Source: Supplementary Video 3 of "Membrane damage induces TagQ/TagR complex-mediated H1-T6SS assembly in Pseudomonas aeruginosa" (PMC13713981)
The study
The authors examine how P. aeruginosa controls its anti-bacterial H1-T6SS, a contractile machine used against neighbouring bacteria, and how the cell envelope proteins TagQ, TagR, TagS, TagT and the kinase PpkA take part.

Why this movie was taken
To compare untreated cells with cells on agarose pads containing one of four membrane-active compounds. All cells are the parental strain (ΔretS, which raises H1-T6SS expression) carrying the sheath protein TssB1 fused to mNeonGreen (green), used to see sheath assembly and contraction. Only the green channel is shown, contrast enhanced and enlarged 2x. Five clips seem to run one after another, 30 frames each, one frame every 3 s (about 1.5 min per clip). The number at top left is the clip, not a clock: 1 untreated; 2 EDTA 2 mM; 3 polymyxin B 20 µg/ml; 4 polymyxin B nonapeptide (PMBN) 40 µg/ml; 5 melittin 40 µg/ml. Different clips show different fields of cells. Scale bar 2 µm.

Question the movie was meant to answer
Does the TssB1-mNeonGreen signal in the cells differ between untreated cells and each treatment, and if so how?

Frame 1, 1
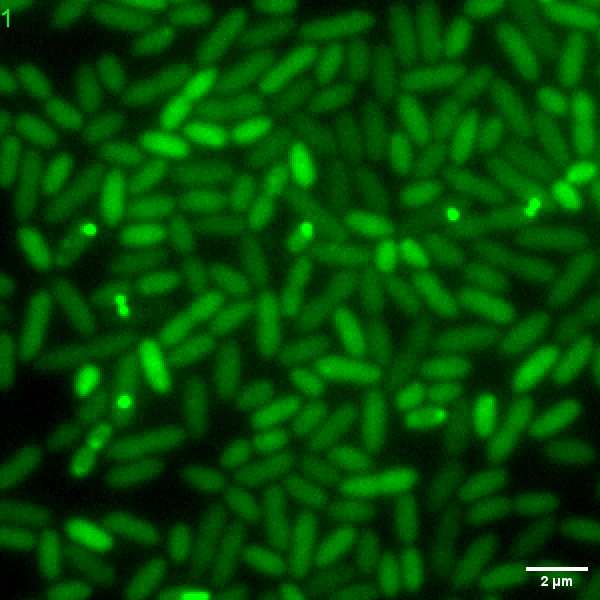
These *P. aeruginosa* cells are mostly holding their H1-T6SS sheath protein in reserve: in the untreated clip, TssB1-mNeonGreen fills nearly every rod diffusely, as expected for unassembled subunits in the cytoplasm. From other work, TssB1 and TssC1 polymerise on an envelope-anchored baseplate around an Hcp tube tipped with VgrG. The sheath then contracts abruptly, driving tube and effectors outward, and the ATPase ClpV1 dismantles it so subunits can be reused. Deleting retS raises expression, but firing also needs a trigger: TagQRST is thought to relay envelope disturbance to the kinase PpkA, which phosphorylates Fha1 and promotes assembly.

The treatments probe that trigger at different points. EDTA strips the divalent cations that bridge LPS, polymyxin B binds lipid A and disrupts both membranes, its nonapeptide mainly perturbs the outer membrane, and melittin permeabilises bilayers.

At this moment, roughly eight or so cells among well over a hundred carry compact bright foci, some paired and several near a pole. These probably mark assembled or contracted sheaths, though one frame cannot separate them from inert aggregates. Neighbouring cells differ in diffuse brightness, suggesting unequal TssB1 levels; brightness alone does not indicate firing. This sparse activity is the baseline.

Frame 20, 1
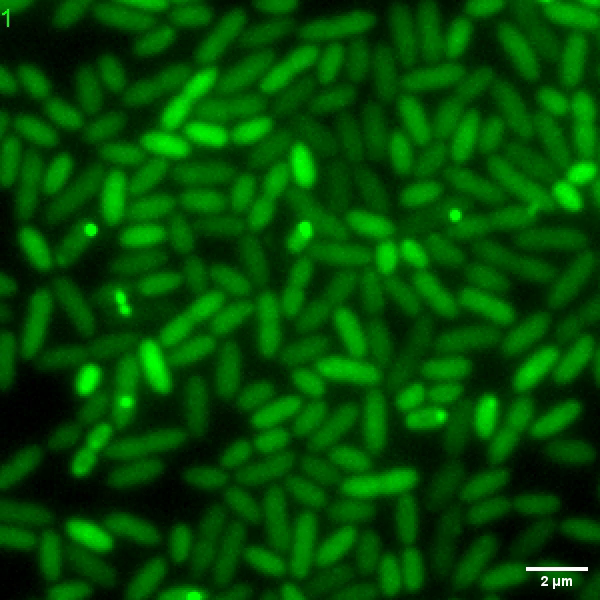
Roughly half a dozen untreated cells are cycling their H1-T6SS sheaths while the rest keep TssB1 in reserve. The clearest began with touching foci. Its TssB1-mNeonGreen extends into a thin rod of about 1.2 µm by 24 s, is shorter and thicker 3 s later, holds for about 10 s, then splits into two spots and fades to a faint remnant within 6 s. This is extension, contraction within one frame interval and dismantling, probably by ClpV1; effector delivery is not visible.

A nearby cell keeps one focus, grows a thin filament beside it over about 6 s, which becomes a compact body within 3 s and disappears within about 15 s, so assembly recurs at or near one site. One bright, smooth cell also joins in: it gains a focus within 6 s and has dispersed it about 20 s later. In another cell a focus fades and returns as the cytoplasm brightens and dims in opposition. These changes argue against inert aggregates there, though a few foci stay unchanged.

Firing remains sparse. In dense ΔretS cultures such baseline activity is partly a reply to H2-T6SS attacks by sister cells (PMC11323562), which this movie cannot show.

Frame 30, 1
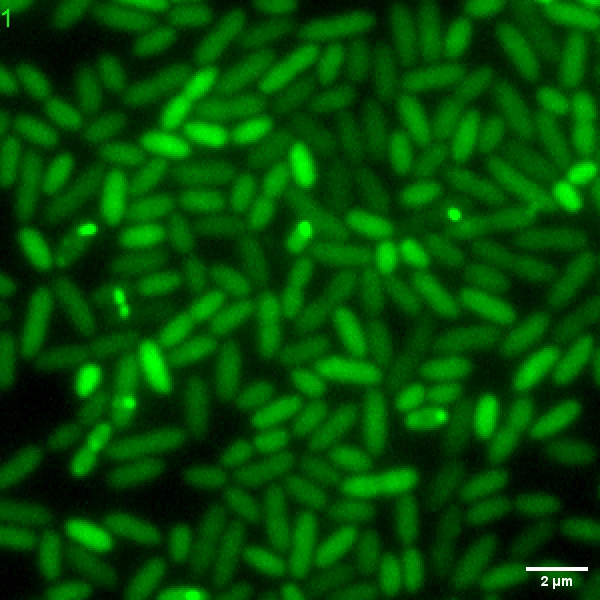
At least three untreated cells are still working their H1-T6SS sheaths, some repeatedly at one site. A polar focus that stays compact, and briefly shrinks, elongates into a short rod across the cell end within about 10 s and then becomes a thick, bright body. This fits TssB1/TssC1 polymerising from a site near the envelope and then contracting, with contraction faster than the 3 s sampling.

The pair of touching foci in another cell behaves as two separate firing sites. The upper one extends a thin filament over about 10 s that is short again by 27 s; the lower one sends out its own filament at about the same moment and shortens 3 s later. In a third cell a focus that had faded becomes bright again within about 3 s and persists, so its subunits were reusable. Another cell's weaker focus fades gradually, consistent with ClpV1 dismantling, although drift out of focus could look similar.

Two polar foci do not change at all, so a persistent focus can occur without any treatment. Most neighbours keep TssB1 diffuse, and firing remains sporadic and confined to already active cells.

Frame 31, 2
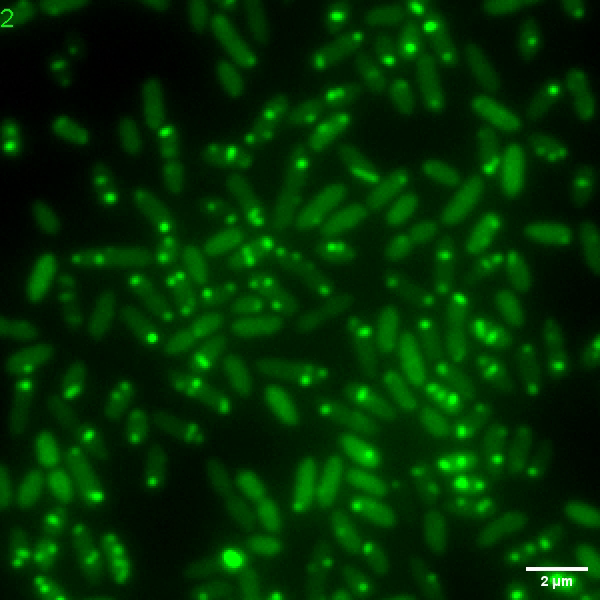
EDTA-treated cells have drawn TssB1 into local assemblies on a scale the untreated field never showed. Well over half now carry at least one TssB1-mNeonGreen focus, and many hold two to five, at poles and along the sides. These are different cells, so this is a comparison between populations, not recruitment caught happening.

EDTA probably acts by removing the Mg²⁺ and Ca²⁺ that bridge neighbouring LPS molecules, loosening the outer membrane. TagQRST could relay that disturbance to PpkA, licensing assembly at several sites per cell; other work has also linked cation chelation to H1-T6SS activation. Many multi-focus cells have dim cytoplasm, consistent with sheaths drawing on the TssB1 pool.

Most foci are compact, fitting early or contracted sheaths, while one cell holds a straight rod along its side, resembling an extended sheath. Clumping caused by damage remains possible until the foci show cycling. Some neighbours stay diffuse, so the response is uneven.

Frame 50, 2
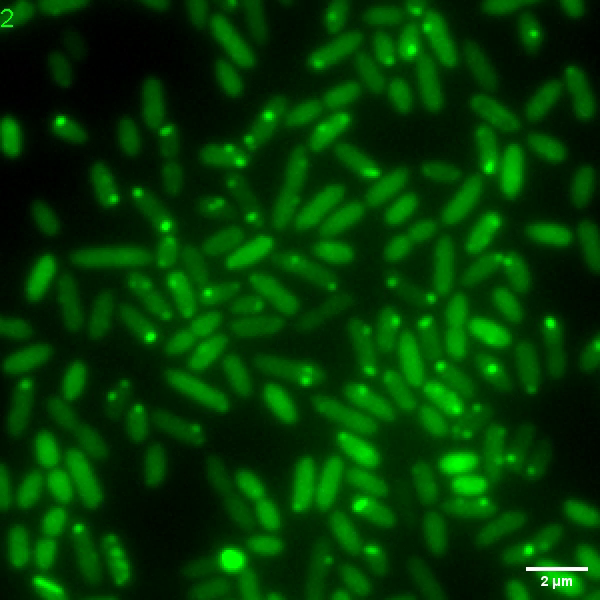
EDTA-treated cells are now dismantling most of their TssB1 assemblies. Within about a minute the foci fall from roughly 150 to 70, with losses outnumbering new assemblies about three to one. In one cell, one of two foci shrinks while the other grows, and then that one disappears too as the cell fills with diffuse TssB1-mNeonGreen; two strongly labelled neighbours likewise lose their foci and brighten far more than smooth cells do. This exchange points to recycling, probably by ClpV1, and argues against irreversible clumps there. Smooth cells also brighten, because contrast is rescaled as bright foci vanish, so the refill is clear only in such cells and small in most.

Firing has not stopped. The cell whose straight rod opened the clip contracts it within 3 s and dismantles it within about 15 s, then extends a second rod near the same pole about 40 s later. Elsewhere a polar rod elongates over about 10 s, then thickens.

EDTA thus appears to have provoked a burst that began before imaging. In earlier work with polymyxins, slow mounting on agarose likewise left mainly the decline to observe (PMC11881912). Some dim cells keep polar foci, suggesting slower turnover.

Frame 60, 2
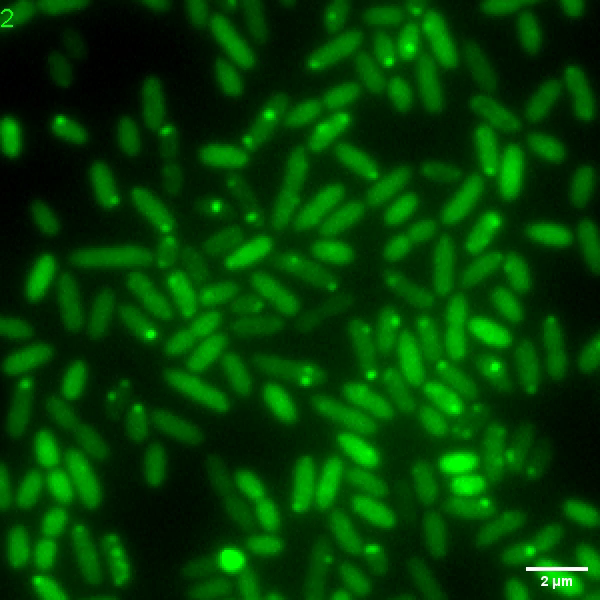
EDTA-treated cells go on dismantling, and new assembly has almost stopped. Over these 30 s about twenty sites lose their TssB1-mNeonGreen focus and hardly any appears, so the count falls to about 40, still several times the untreated level. A cell with several foci becomes smooth within about 10 s while its cytoplasm fills in, and one strong polar focus largely collapses within 3 s, so dismantling can be quick once it begins.

Rods begun earlier complete their cycles. A short rod across one cell end becomes a compact focus within about 6 s and then dims. Near the field's edge a long rod is shorter and thicker within 3 s, holds for several seconds, splits into two spots and leaves one polar focus while the cytoplasm brightens. This fits contraction followed by dismantling that starts partway along the sheath. Another dim cell condenses a hazy patch into one bright focus.

A few very dim cells keep several small, nearly unchanged foci. Slow turnover is possible, but these may be stalled sheaths or aggregates in damaged cells. The overall decline suggests a transient response to EDTA, probably because the envelope signal weakens.

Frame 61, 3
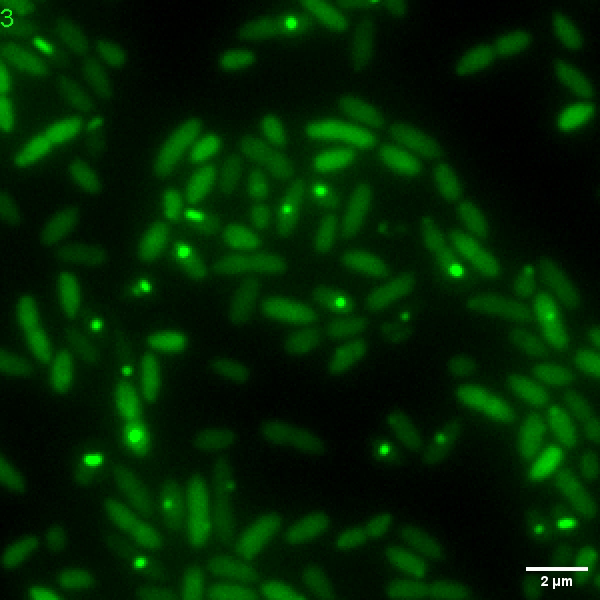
Polymyxin B-treated cells have concentrated TssB1 in more places than untreated cells did, but differently from EDTA-treated ones. This is a new population, so the difference is a comparison, not a change seen happening. Roughly a fifth to a quarter of cells carry a TssB1-mNeonGreen focus, against well under a tenth without treatment and over half early in EDTA. Most responders hold one large, bright assembly rather than several small ones, and a few are short bars, possibly extending or contracted sheaths.

Polymyxin B binds lipid A and displaces its bridging cations, so it probably feeds the same TagQRST–PpkA trigger; other work reports that it provokes H1-T6SS activity. Concentrating subunits at one site could explain why many of these cells are so dim elsewhere. Because the drug also breaches the inner membrane, leakage of soluble TssB1 or clumping in dying cells could look similar. Cycling would separate these possibilities. Most neighbours remain diffuse, so the response is uneven.

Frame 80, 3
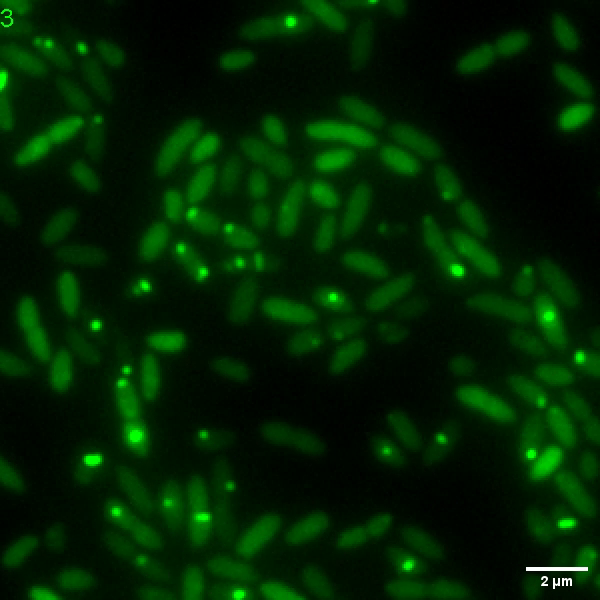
Polymyxin B-treated cells are recruiting TssB1 into new sheaths faster than they recycle old ones, so firing is asynchronous and rising, unlike the declining burst in EDTA. Over this minute new sites outnumber lost ones by roughly three to one, many in previously smooth cells. One dim cell forms a straight rod that shortens and ends as a polar focus within about 20 s. Another fires twice near one pole: a rod extends, compacts and dims, and about 30 s after the first a second rod grows there, fitting reuse of a site. A long cell forms a focus and a short bar within about 10 s as its diffuse TssB1-mNeonGreen drops sharply, probably by recruitment, though sudden leakage could contribute.

Two other cells lose their foci and brighten diffusely, so they evidently retain soluble protein and probably ATP for ClpV1. This argues against death-related clumping in these cells. Two touching cells assemble foci near their shared border about 12 s apart, then both fade. This resembles the T6SS "dueling" known between *P. aeruginosa* sister cells (PMC11323562), but a common response to the drug is equally possible.

Some very dim cells keep bright, unchanged assemblies, perhaps stalled sheaths or aggregates in badly damaged cells.

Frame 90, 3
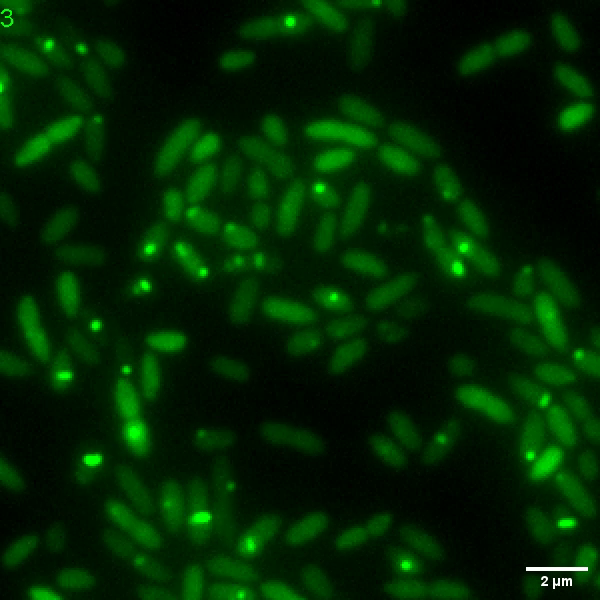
Polymyxin B-treated cells are still firing and recycling side by side, and two now show most of a sheath cycle. In each, a smooth cell lays a thin TssB1-mNeonGreen bar across its short axis within about 6 s. The bar reaches nearly wall to wall, then becomes a shorter, thicker body toward one side within 3 s. This fits a sheath extending until it meets the opposite envelope and then contracting. The rest of the cytoplasm dims by roughly a quarter, as expected if the sheath draws on the soluble pool; earlier work timed such assembly at about 9 s (PMC11881912).

Several other smooth cells gain foci. One lies near a neighbour's established focus, so dueling is possible but unproven. Another cell rebuilds a focus about 15 s after losing one. Meanwhile, several cells lose foci while their diffuse signal brightens, probably through ClpV1 recycling; recently formed foci begin fading after about 15-20 s.

Gains and losses now look roughly balanced, which suggests the drug's stimulus persists. A few very dim cells keep bright, nearly unchanged bodies, so stalled sheaths or aggregates remain plausible there.

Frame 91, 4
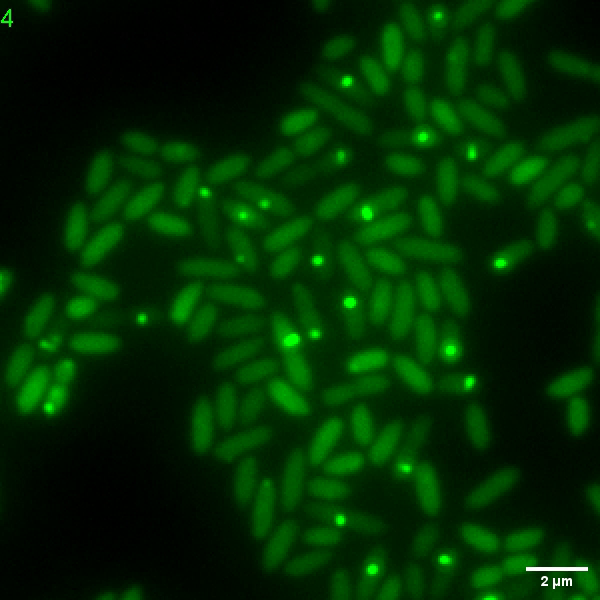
Cells treated with the polymyxin B nonapeptide (PMBN) have also gathered TssB1 into assemblies, in roughly a fifth of the population. That is close to the share at the start of the polymyxin B clip, above the untreated field and well below early EDTA. These are new cells, so this is a comparison between populations. Almost every responder holds a single compact TssB1-mNeonGreen focus, often near a pole, and no clear long sheath is visible.

PMBN lacks polymyxin B's fatty acyl tail. From other work, it still binds LPS and loosens the outer membrane but largely spares the inner one. If these foci prove to cycle, outer-membrane disturbance alone would probably suffice to engage TagQRST–PpkA signalling. Several focus-bearing cells have very dim cytoplasm; with the inner membrane probably intact, subunit recruitment explains this better than leakage, although low expression could contribute. One frame cannot distinguish contracted sheaths from early or stalled ones, or from aggregates. Most cells remain smooth, so responsiveness is again uneven.

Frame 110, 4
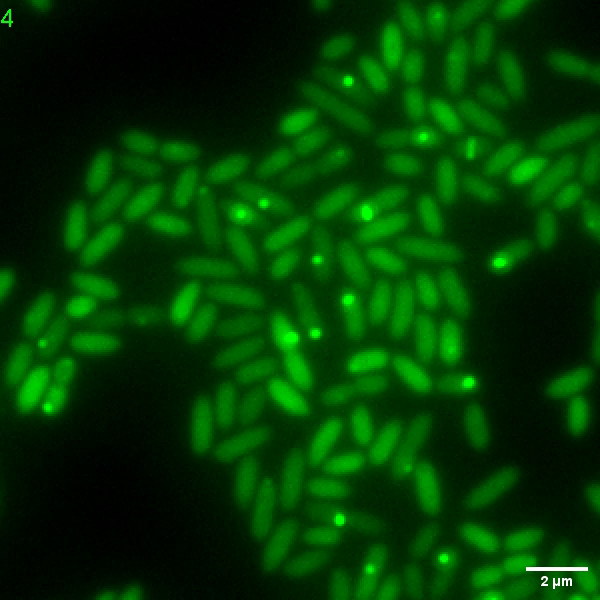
PMBN-treated cells are cycling their H1-T6SS sheaths, and the assembly that does occur is mostly rebuilding at or near earlier sites. In at least four cells the TssB1-mNeonGreen focus shrinks or nearly vanishes, then regains much of its brightness within about 6 to 25 s. In another, a compact body extends as a bar across the cell, condenses within 3 s, shrinks to a dot, then extends again about 25 s later, fitting repeated extension and contraction. The stimulus probably keeps acting locally, or a baseplate or membrane complex survives for reuse; no focus clearly appears in a cell that lacked one, unlike with polymyxin B.

Elsewhere dismantling dominates, and roughly a third of the foci are lost. At least five cells lose most of theirs, one within about 9 s, as expected from ClpV1. Their soluble TssB1 rises only slightly more than in smooth cells, because much of the field's brightening is contrast rescaling as foci fade. Cycling argues against inert aggregates in these cells and fits outer-membrane disturbance as a sufficient trigger; earlier work found that the PMBN response needs TagQ and PpkA (PMC11881912). A few compact foci barely change and remain ambiguous.

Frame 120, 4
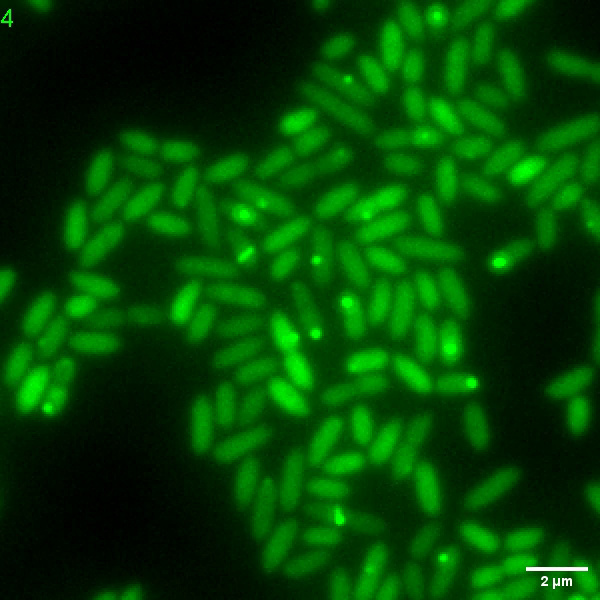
PMBN-treated cells are still firing, but dismantling clearly outpaces assembly: fewer than half the opening foci still stand out. The cell that had rebuilt a rod across its width shows the later part of a cycle. Its TssB1-mNeonGreen rod becomes a shorter, thicker body within about 3 s, rounds to a dot by about 15 s, then disperses by about 24 s as the cytoplasm refills beyond its smooth neighbours. This fits contraction followed by ClpV1 dismantling. Another cell holds a large focus for several seconds, then reduces it to a small one over about 10 s. Several smaller foci also fade.

New firing is rare and largely confined to cells already seen to respond. One cell, smooth for more than a minute after losing a small focus, forms a spot and then a straight rod across its width within 6 s while its remaining cytoplasm dims. Two others rebuild foci that had faded, and one established focus sprouts a short extension. The stimulus therefore persists only weakly, or a few sites stay primed. This waning agrees with earlier work, in which PMBN responses on agarose were caught declining and were briefer than with polymyxin B (PMC11881912). A few compact foci remain nearly unchanged and could be stalled sheaths.

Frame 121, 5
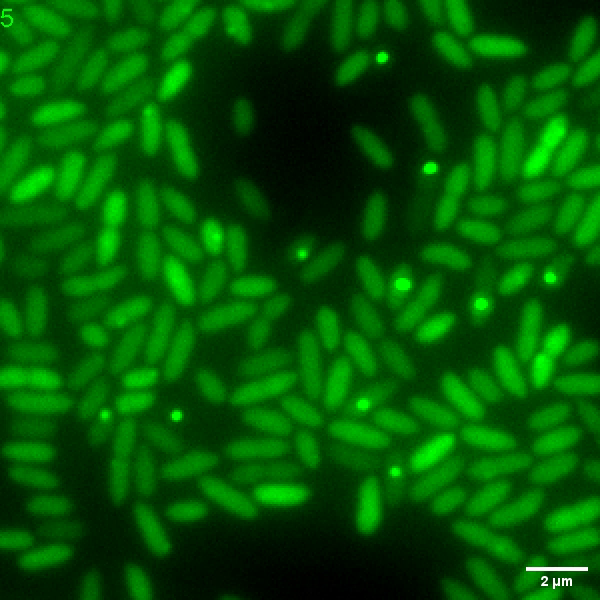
Melittin-treated cells mostly keep TssB1 soluble, so at first sight this membrane-active peptide has not engaged the H1-T6SS as EDTA, polymyxin B or PMBN did. About ten cells of some 150 carry a TssB1-mNeonGreen focus, close to the untreated share. These are new cells, so this is again a comparison between populations.

The responders look unusual. Each holds one round, intense focus and no extended sheath, while the rest of the cell is very dim; around two or three foci hardly any cell body is visible. Such cells may have put nearly all their subunits into one sheath. Alternatively, melittin, which is known to form pores in bilayers, may have let soluble TssB1 leak out and left a stalled sheath or aggregate, with too little ATP for ClpV1 to dismantle it. Cycling with cytoplasmic refilling would favour firing; unchanging foci would favour damage.

If the sparse pattern holds, general membrane permeabilisation is probably not enough. The trigger may instead sense LPS or cation disturbance, which EDTA, polymyxin B and PMBN share, although too low an effective melittin dose is also possible.

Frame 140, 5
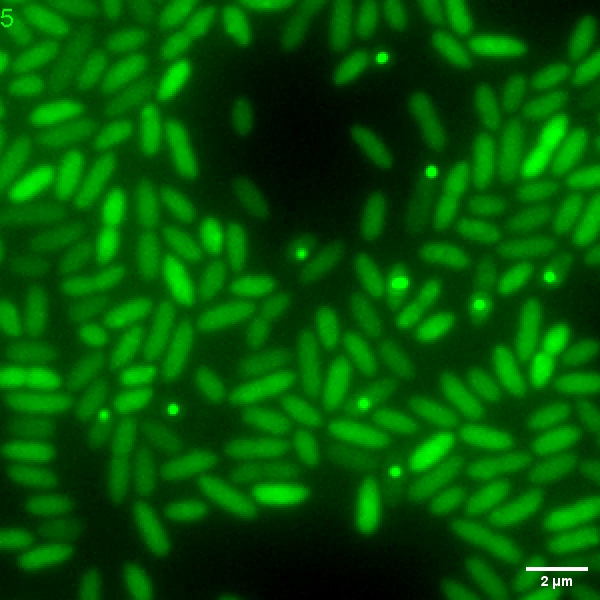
Melittin-treated cells are leaving their H1-T6SS almost idle. Over roughly a minute, no smooth cell clearly gains a TssB1-mNeonGreen focus, no straight sheath extends, and nearly all of the same ten foci persist. That is less turnover than even the untreated cells showed, and nothing like the cycling under EDTA, polymyxin B or PMBN.

One cell still recycles. Its focus fades over nearly 30 s while the rest of the cell brightens by about 15%, then returns at the same spot within about 6 s as the cytoplasm dims again. Foci elsewhere stay sharp and constant, so a focus shift is unlikely; TssB1 was probably dismantled and reassembled, which means this cell keeps subunits and energy for ClpV1. A second, oblong body loses a short side extension at about 10 s and becomes round. The other focus-bearing cells stay dim without refilling, so stalled sheaths, slow turnover or aggregates remain possible there.

The smooth majority keep their soluble TssB1, which argues against widespread gross leakage. Melittin may therefore barely breach these envelopes at this dose, so its failure to trigger firing only weakly supports the idea that the sensor responds specifically to LPS or cation disturbance.

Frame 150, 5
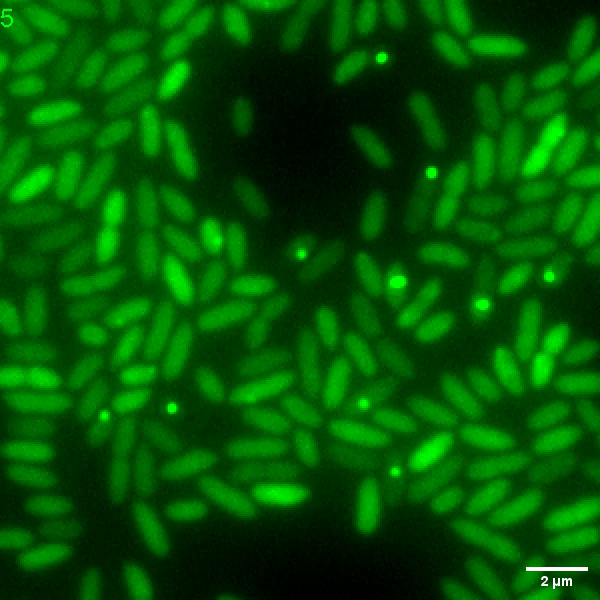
Melittin-treated cells remain almost idle to the end of the clip. Over these final 30 s the same ten or so compact TssB1-mNeonGreen foci persist, with no straight sheath, dispersal or clear refilling of the dim cells around them. Under EDTA, polymyxin B or PMBN, ClpV1-type dismantling often emptied a focus in this time. These bodies could be stalled sheaths, slowly turning-over ones or aggregates, but two untreated foci were just as constant for a whole clip, so persistence alone does not show damage by melittin.

One previously smooth, fairly bright cell gains a small spot at its side, which stays for about 15 s. It may be starting a sheath, so the machinery is probably not wholly blocked, but the spot is too faint to call firing.

Other cells keep a steady soluble pool, again arguing against gross leakage. Across the clips, the three LPS-targeting or cation-stripping treatments coincide with widespread assembly and melittin does not. This favours a trigger linked to LPS or cation disturbance, provided this melittin dose really disturbs the envelope, which TssB1 alone cannot show.

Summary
*P. aeruginosa* keeps TssB1 as a soluble pool and polymerises it into H1-T6SS sheaths that contract and are dismantled, probably by ClpV1. In known models, TagQRST relays envelope disturbance to PpkA, which promotes assembly. In clip 1 (untreated, about 1.5 min), about half a dozen cells cycled sheaths, with contraction inside one 3 s interval, while most stayed diffuse. In clip 2 (EDTA), over half the cells began with foci, often several each. Foci fell from about 150 to about 40, and new assembly almost stopped, as after a burst that preceded imaging. In clip 3 (polymyxin B), about a fifth to a quarter began with mostly single, large assemblies. New ones at first outnumbered losses and then balanced them; bars formed within about 6 s before shortening. In clip 4 (PMBN), about a fifth began with foci; new assembly was mostly rebuilding at earlier sites, and fewer than half the foci still stood out at the end. In clip 5 (melittin), about ten compact foci persisted; one faded and was rebuilt, and no clear sheath extended.

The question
Yes, TssB1-mNeonGreen differs between treatments, and the movie answers this clearly for EDTA, polymyxin B and PMBN but only partly for melittin. The openings of clips 2, 3 and 4 show more cells with assemblies than clip 1: most and multiple with EDTA, fewer and mainly single with the polymyxins. Later frames show extension, shortening and dispersal, so many foci are working sheaths. Clip 5 resembles untreated cells in focus number but shows even less turnover. Each condition is one field of different cells without a pre-treatment view. Contrast appears to be rescaled in every frame, so brightness is not comparable between clips, and the general brightening in clips 2 and 4 is not evidence of refilling; only cells that brighten beyond smooth neighbours show it. Earlier work found that PMBN needs TagQ and PpkA, and that agarose mounting catches mainly the decline of polymyxin responses (PMC11881912). Effector delivery, pathway dependence and melittin's envelope damage are not tested here.

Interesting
First, EDTA and PMBN activity waned while polymyxin B activity rose and then held. The signal may adapt, or polymyxin B may keep disturbing LPS. I am fairly sure of the difference in these fields, unsure of the cause: in the paper's other movies, polymyxin B fields of tagged strains either rise or fall, so time since treatment may matter. Imaging from before drug addition, with cation add-back and replicates, would test it.

Second, PMBN-treated cells rebuilt assemblies at or near the same site, some within 6 to 25 s and one after more than a minute, and some EDTA and polymyxin B cells refired near one pole. A membrane complex or baseplate may be reused. I am fairly sure of the repeated rods, less so of foci that merely dim and return. Co-imaging TssB1 with a labelled membrane-complex protein such as TssM1 or TssJ1 would help.

Third, some compact foci never change, under melittin but also without treatment. They may be stalled sheaths, slowly recycled ones, or aggregates in damaged or ATP-poor cells. Their persistence is clear; their identity is not, and one melittin cell evidently still recycles. Viability dye, an ATP sensor, ClpV1 imaging and photobleaching could separate these, and outer-membrane dye uptake would check melittin's effect.

